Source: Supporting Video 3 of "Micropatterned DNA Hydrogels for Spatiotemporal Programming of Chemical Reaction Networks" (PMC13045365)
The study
The authors 3D-print arrays of DNA-functionalized hydrogel posts in microfluidic channels as cell-free artificial cell-like units, and study how they communicate by diffusing DNA strands through strand displacement reactions.

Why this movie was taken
It compares two layouts of the same two post types, which exchange DNA strands in a network designed with negative feedback. Left panel: alternate arrangement; right panel: clustered arrangement (Posts 1 in the left half, Posts 2 in the right). Each is a 12 × 12 array, 310 µm spacing, posts about 200 µm wide. Input DNA (5.6 µM) fills the channel at the start. Widefield fluorescence at room temperature; magenta is Posts 1 and green Posts 2 (inferred from the layout). Dyes are quenched until a quencher strand is displaced, so brightness reports activation. Kymographs below are taken along the orange line across each array; their horizontal orange line appears to mark current time. Clocks differ: 2.5 to 720 min left, 2.5 to 2997.5 min right. Scale bars 500 µm.

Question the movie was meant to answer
How does the fluorescence of each post type change over time and position in the two arrangements?

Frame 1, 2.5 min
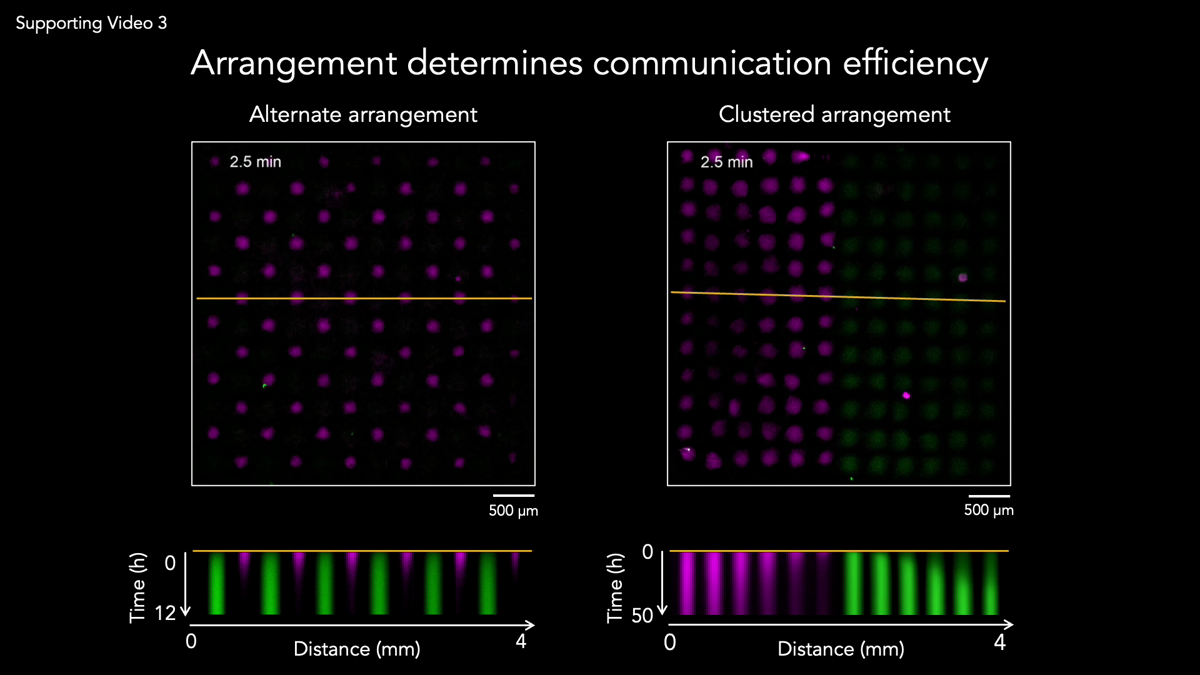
Each hydrogel post is a cell-free stand-in for a cell: a porous gel holding anchored DNA complexes, through which short strands diffuse. An incoming strand binds a complex and displaces its partner; losing a quencher lights the dye, and freed strands can carry messages to other posts. The likely circuit is that input DNA activates Posts 1, which release a strand that activates Posts 2, and Posts 2 return a strand that shuts Posts 1 down. Both arrays carry the same chemistry, so the experiment tests how distance shapes this feedback: alternating posts have partners one spacing away, whereas clustered posts may be millimetres from theirs.

At 2.5 min, Posts 1 are already fluorescent in both arrays, consistent with fast displacement by input filling the channel. Their uneven brightness in the cluster probably reflects differences in gel loading or input delivery. Posts 2 are almost dark in the alternate array and only faint in the clustered one. That faint signal extends to posts about 2 mm from the boundary, too far for a diffusing strand to travel this soon, so incomplete quenching or leak is likelier than communication. Feedback is not yet evident; the kymographs, already drawn in full, preview later times.

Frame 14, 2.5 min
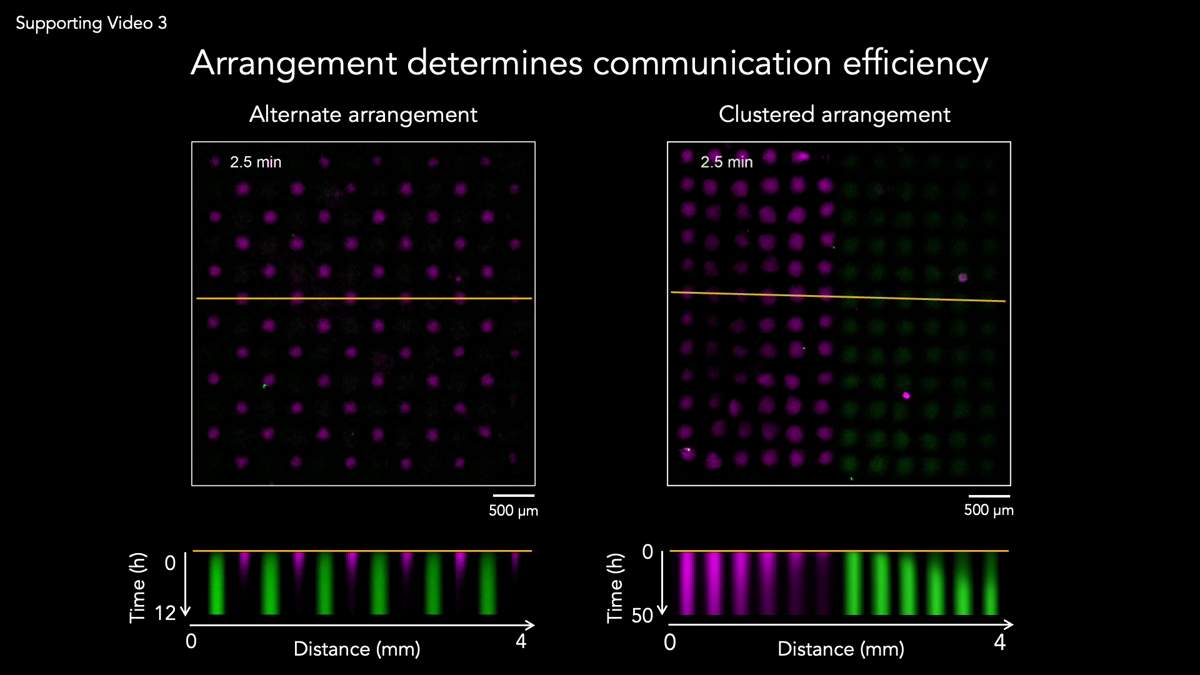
Neither array has advanced: both clocks still read 2.5 min, and Posts 1 and Posts 2 keep the same brightness, so this is a held opening image. It says nothing about whether the reaction has reached a steady state.

The pause falls near the start of any exchange between alternating posts, and well before exchange across a cluster. A short DNA strand in water typically diffuses at roughly 100 µm²/s, so covering a full 310 µm spacing would take about 8 min, but the open gap between neighbouring gels is only about 110 µm and needs about a minute. Crossing 2 mm would take several hours. Release from one gel and binding in the next would probably slow the relay further. Posts 1 therefore show mainly their direct response to input, with little time for a returning strand to switch them off. That fits the near-dark Posts 2 in the alternate array, and leaves leak or incomplete quenching as the likelier source of the faint Posts 2 signal in the cluster.

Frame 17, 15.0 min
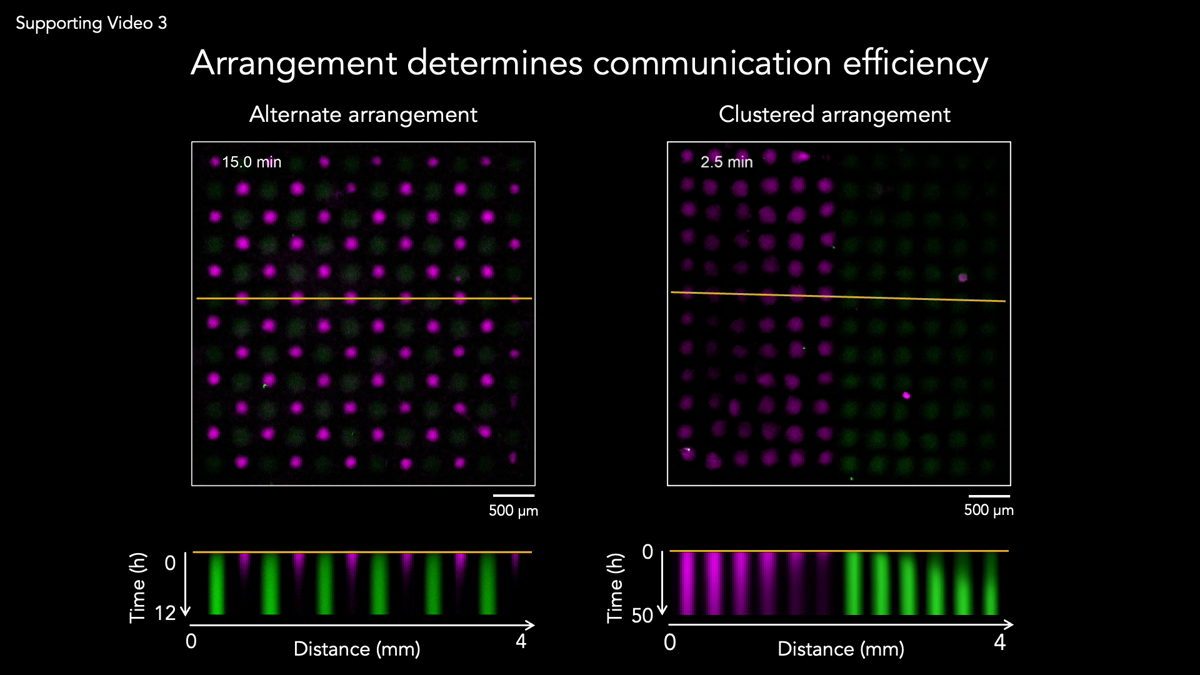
In the alternate array, Posts 1 are still activating while Posts 2 begin to respond. Posts 1 roughly double between 2.5 and 15 min, most steeply at first and more slowly after about 10 min, as expected if input is still soaking into the gel and displacing quenchers from a shrinking pool of intact complexes. The signal at 2.5 min was therefore only the start of activation.

Posts 2 are barely brighter at 5 min, glow faintly across their whole width by 10 min and gain nearly half as much again by 15 min, a nearly steady climb with no sign yet of slowing. Any delay before this rise is at most a few minutes, so what sets Posts 2 apart is their slow build-up from near darkness. That still suits a relay in which Posts 1 release a strand that crosses the short gap to the neighbouring gel and reacts there, but slow direct activation by input or leak would look similar. Outermost Posts 2, with fewer neighbours, look fainter. Outermost Posts 1 are also dimmer, so smaller gels or uneven illumination could contribute.

Posts 1 show no net shutdown, so any returning inhibitor is still outpaced by activation. The clustered array remains held at 2.5 min, so the layouts cannot yet be compared.

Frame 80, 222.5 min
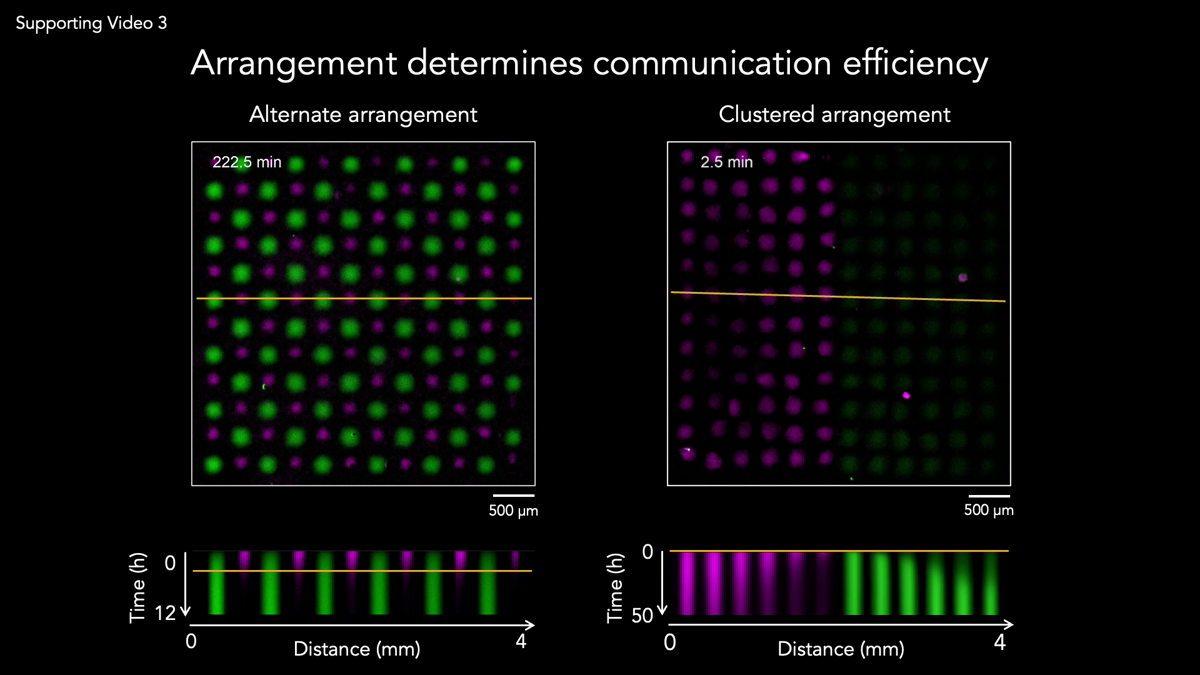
Negative feedback now appears to be acting in the alternate array: Posts 2 activate steadily while Posts 1 switch off. Posts 1 peak near 40 min, lose about a tenth of that by 90 min, then fall progressively to about half by 222.5 min. Posts 2 brighten throughout, more than fourfold since 15 min and fastest in the first hour, so Posts 1 shutdown follows Posts 2 activation, as expected if the returning strand must build up before it outweighs input-driven activation. That strand probably restores quenching in Posts 1.

Posts 1 dim across the whole array, consistent with every post having partners one spacing away. Bleaching could contribute, but Posts 1 farthest from the boundary hold steady for more than 12 h in the clustered kymograph, which argues against it as the main cause if imaging exposure was similar.

Outermost Posts 2 have caught up with, and in places outshine, central ones, so their early faintness was a delay rather than a lower limit. The clustered array remains held at 2.5 min.

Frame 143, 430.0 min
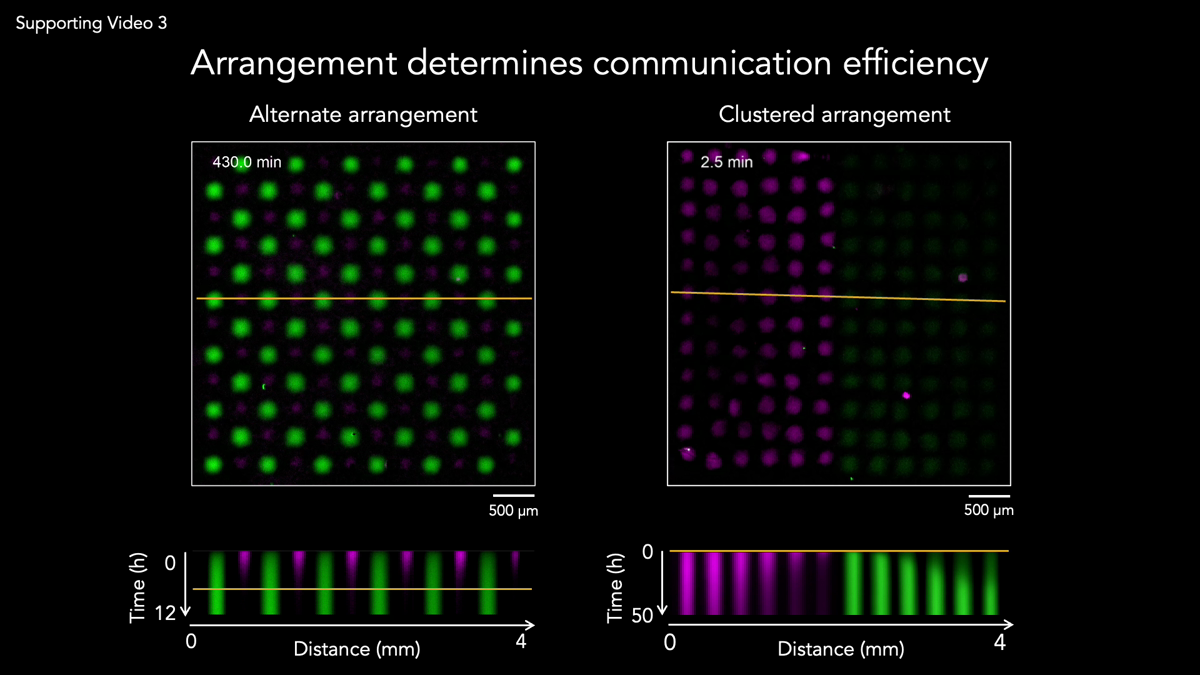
Posts 1 in the alternate array continue their shutdown along one smooth decay, while Posts 2 stay on. Posts 1 fall from about half of their peak at 222.5 min to about 30% by 325 min and a faint, patchy glow near 20% at 430 min, so the excess over the faint glow is roughly halving every 100 min. This proportional fall is expected if lit complexes are re-quenched at a nearly constant chance per unit time, which would follow once returning strand is plentiful. Some of the remaining glow may come from complexes that are hard to reach or from background.

Each Posts 1 trace in the kymograph tapers toward the post centre as it fades. In the array itself the fluorescent profile has narrowed by only about 10% since the peak, so the posts dim almost as a whole and much of the taper is probably loss of the dimmer rim from view. A modest lag in the core, from an inhibitory strand entering at the gel edge, remains possible.

Posts 2 brighten by only about 15 to 20% and approach a plateau, probably as their activatable complexes run out. They do not dim as Posts 1 go dark, so no oscillation appears: Posts 1 give one pulse and Posts 2 behave like a latch, as expected if nothing removes the activating strand or restores their quencher. The clustered array is still held at 2.5 min.

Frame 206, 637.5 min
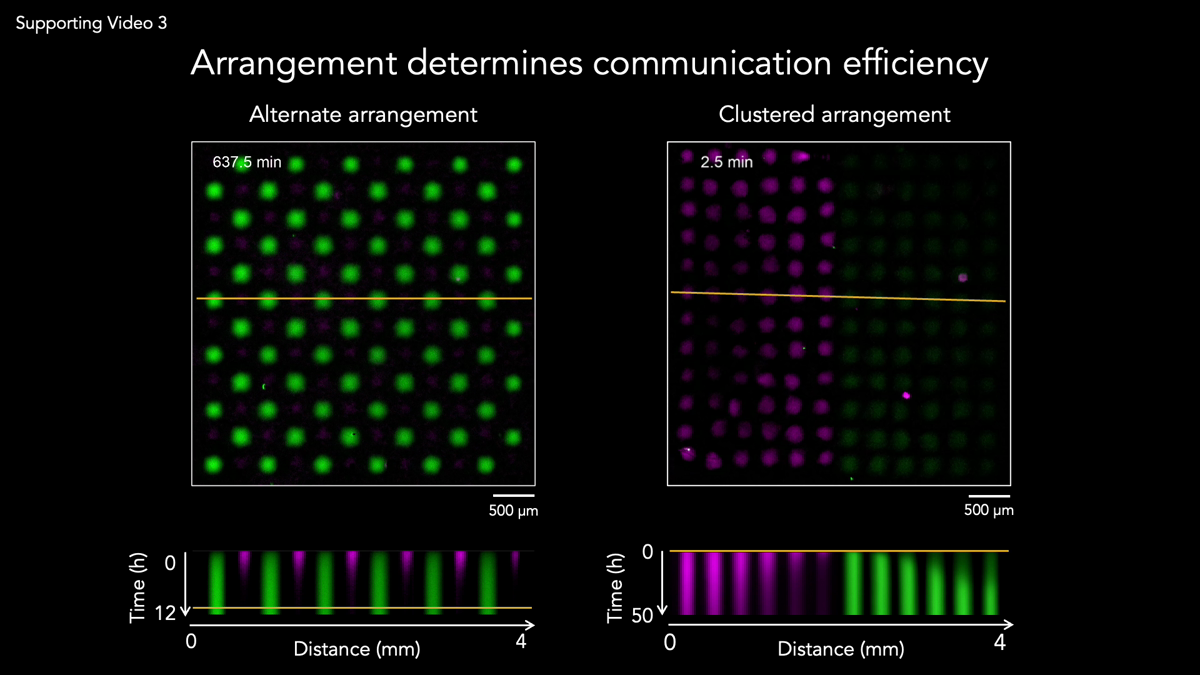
The alternate array has nearly settled into its end state, with Posts 2 on and Posts 1 off. Over these 3.5 h Posts 2 gain only about 5%, while the faint, patchy remnant in Posts 1 loses about a third, sinking to roughly 15% of its peak and fading ever more slowly. Posts 1 do not relight, so any input still present cannot overcome the inhibition, probably because the returned strand is in excess or binds too stably to be displaced.

This is likely the exhaustion of a closed reaction rather than a balance maintained by continuing turnover: DNA complexes are supplied once, and displacement stops when usable ones run out or become energetically stable. Brightness alone cannot separate these possibilities. Posts 2 also keep their signal confined to the gels, which suggests that their dye-bearing strands stay anchored and bleach little. The residual Posts 1 glow may be inaccessible complexes, incomplete quenching or background.

The clustered array is still held at 2.5 min.

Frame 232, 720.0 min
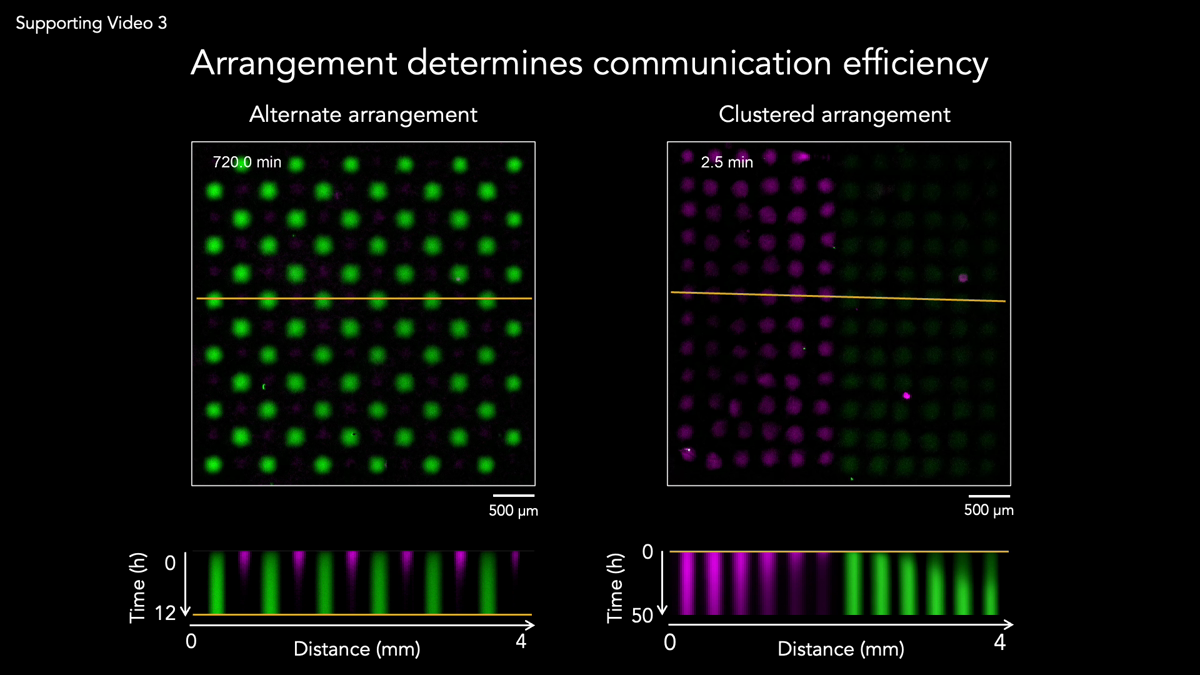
The alternate array reaches the end of its 12 h record without visible further change: Posts 2 stay on at the same brightness, and Posts 1 keep only the faint, patchy remnant seen at 637.5 min. With another 80 min giving neither recovery of Posts 1 nor decline of Posts 2, the circuit has delivered its single pulse and latched, which strengthens the reading that usable complexes are spent or locked in stable duplexes. A very slow drift below the visible range cannot be excluded.

Posts 1 end dark both at the edge and in the middle of the array, so even posts with fewer neighbours received enough inhibitory strand. This is the benchmark for the clustered array: when every partner is one spacing away, activation, return signal and shutdown finish everywhere within 12 h, most of it within about 5.5 h. The clustered array is still held at 2.5 min.

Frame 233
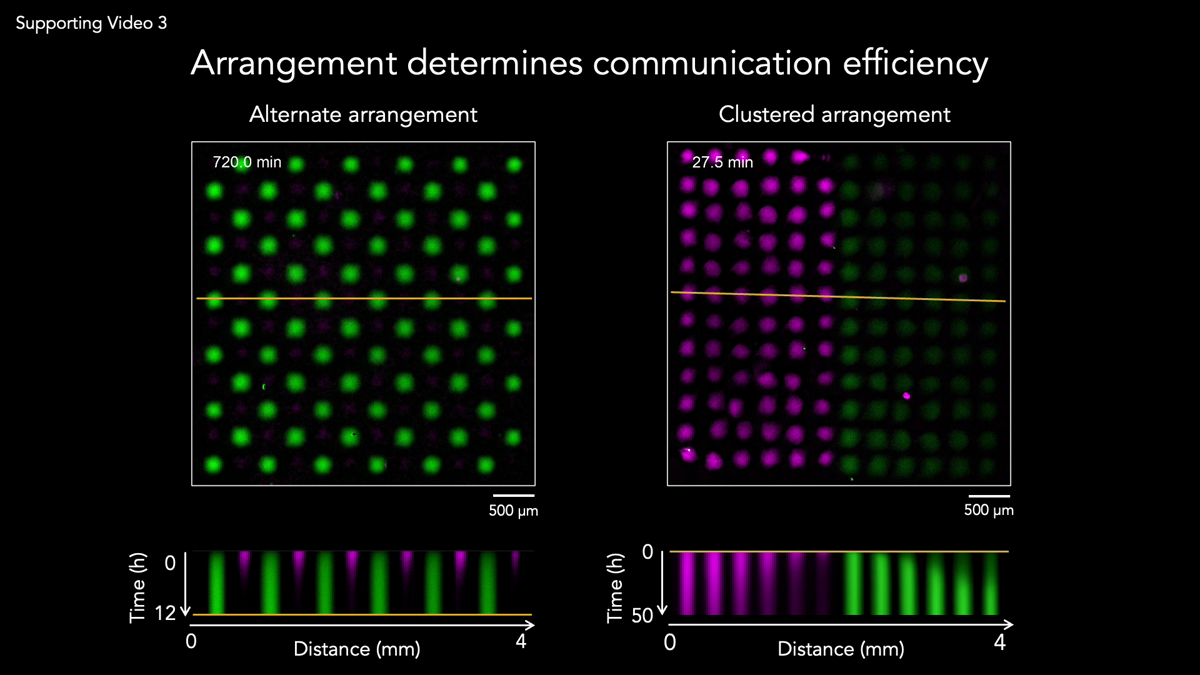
The clustered array now starts to run, and distance already shapes its relay. Posts 1 activate throughout their half, brightening strongly between 2.5 and 27.5 min, as expected if input reaches them from the channel without needing a partner. Posts in the outer rows and column are generally brighter than many in the second and third columns, possibly because interior posts compete for input, though uneven gel loading remains possible.

Posts 2 brighten mainly in the column facing Posts 1, with much less gain farther away. In 25 min a short strand would typically spread about half a millimetre, so this gradient fits an activating strand released by Posts 1 and captured by the first Posts 2 it meets. It also supports reading the earlier uniform faint glow as background or leak.

Posts 1 beside the boundary show no shutdown, so the return signal has not yet overtaken activation. The alternate array is held at its 720 min end state.

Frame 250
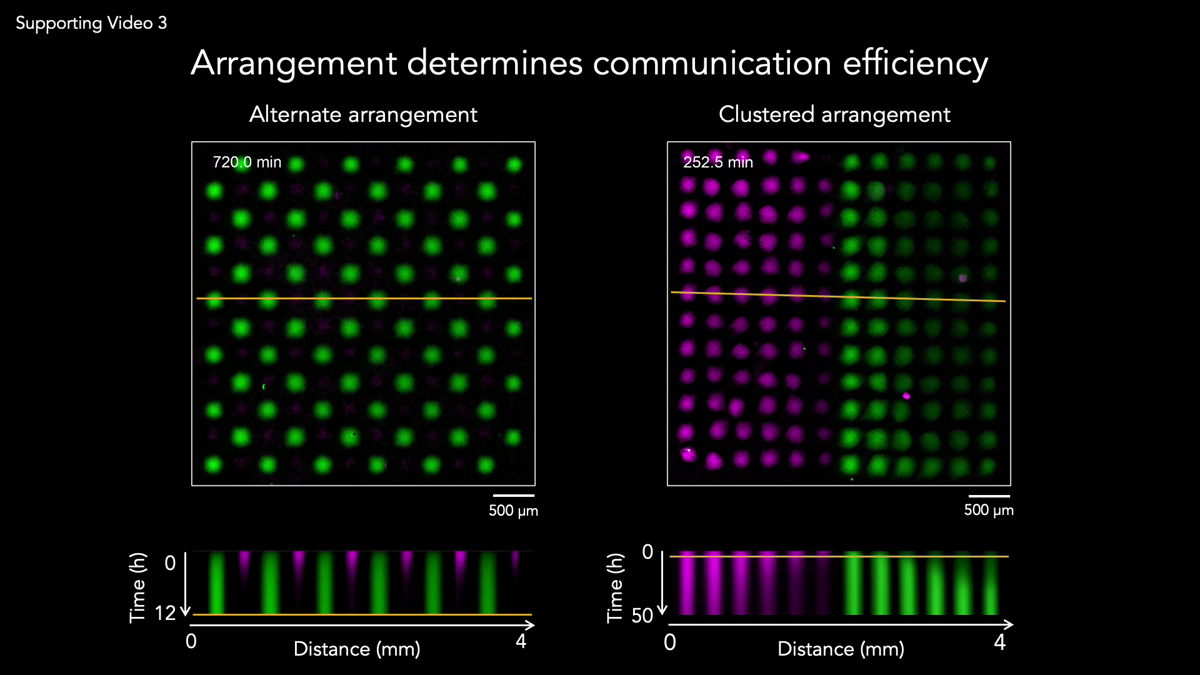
Communication in the clustered array now advances column by column from the boundary. The nearest Posts 2 column brightens strongly over the first 2 h and is near a plateau by 252.5 min; the second follows, reaching about two thirds of that rise, while deeper columns gain much less. Free diffusion could cross the cluster in several hours, so this stepwise spread suggests that each column captures activating strand until its complexes fill, then lets more pass. Posts 2 in the top and bottom rows and the far column outshine some interior ones, perhaps because strand or residual input reaches them through open channel around the array. The top row had been the faintest at 27.5 min, so brighter illumination there is an unlikely cause.

Negative feedback is now visible but local. Boundary Posts 1 begin dimming within about an hour and fall to roughly half their peak by 252.5 min, and the next column has lost about a fifth, while the rearmost columns are still brightening or steady. Because these posts share the same exposure, bleaching is an unlikely cause. The returning strand is probably consumed by the first Posts 1 it meets. By 222.5 min, the alternate array had dimmed Posts 1 everywhere to about half.

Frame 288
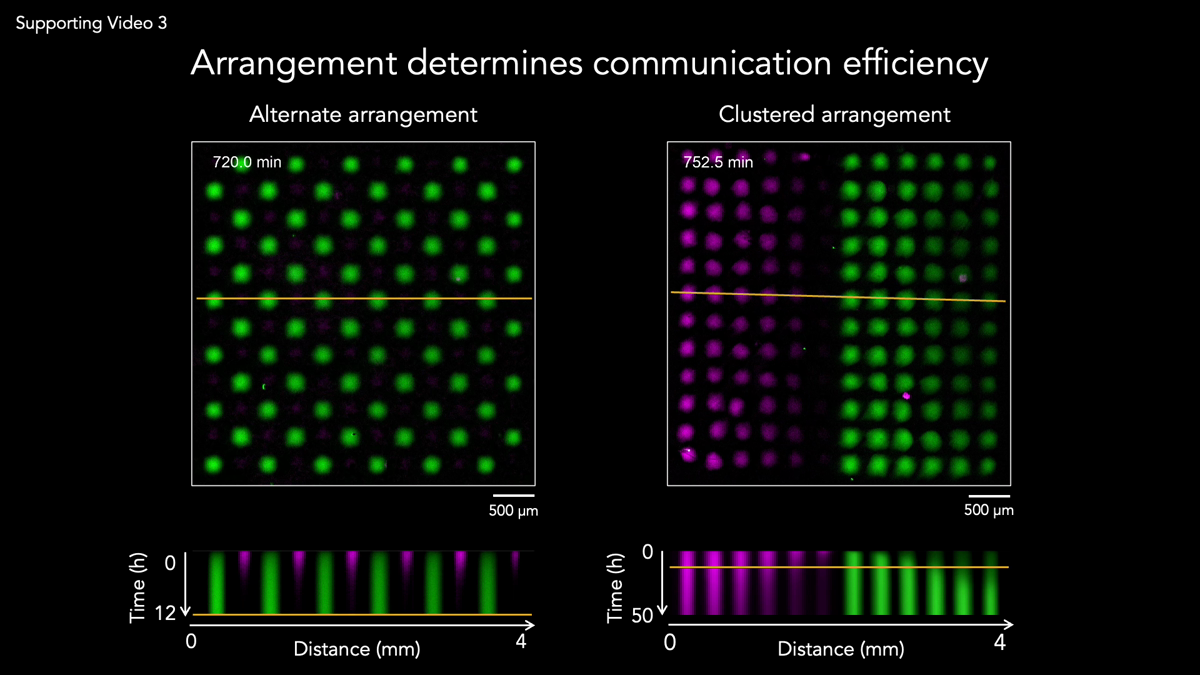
Two slowing fronts now move away from the boundary in the clustered array: activation into Posts 2 and shutdown into Posts 1. The second Posts 2 column catches up with the first by roughly 8 h. The third passes half its rise at about 6.5 h, against 3 h for the second, and nearly matches both by 752.5 min, while the fourth is only about halfway up. Such slowing is expected when strands must diffuse farther past gels that capture them. Shutdown of nearby Posts 1 may also cut the supply of activating strand. Top, bottom and far-edge Posts 2 still lead many interior ones, consistent with delivery around the array.

Boundary Posts 1 are almost dark by about 500 min, and the next column then fades to a weak glow near a third of its peak. The third column loses more than a third and the fourth about a fifth. The fifth has barely begun to fall and the rearmost has lost nothing, so bleaching is not dimming the posts appreciably on this time scale.

At roughly 12 h, the alternate array has silenced all its Posts 1, whereas clustering confines strong feedback to about two columns.

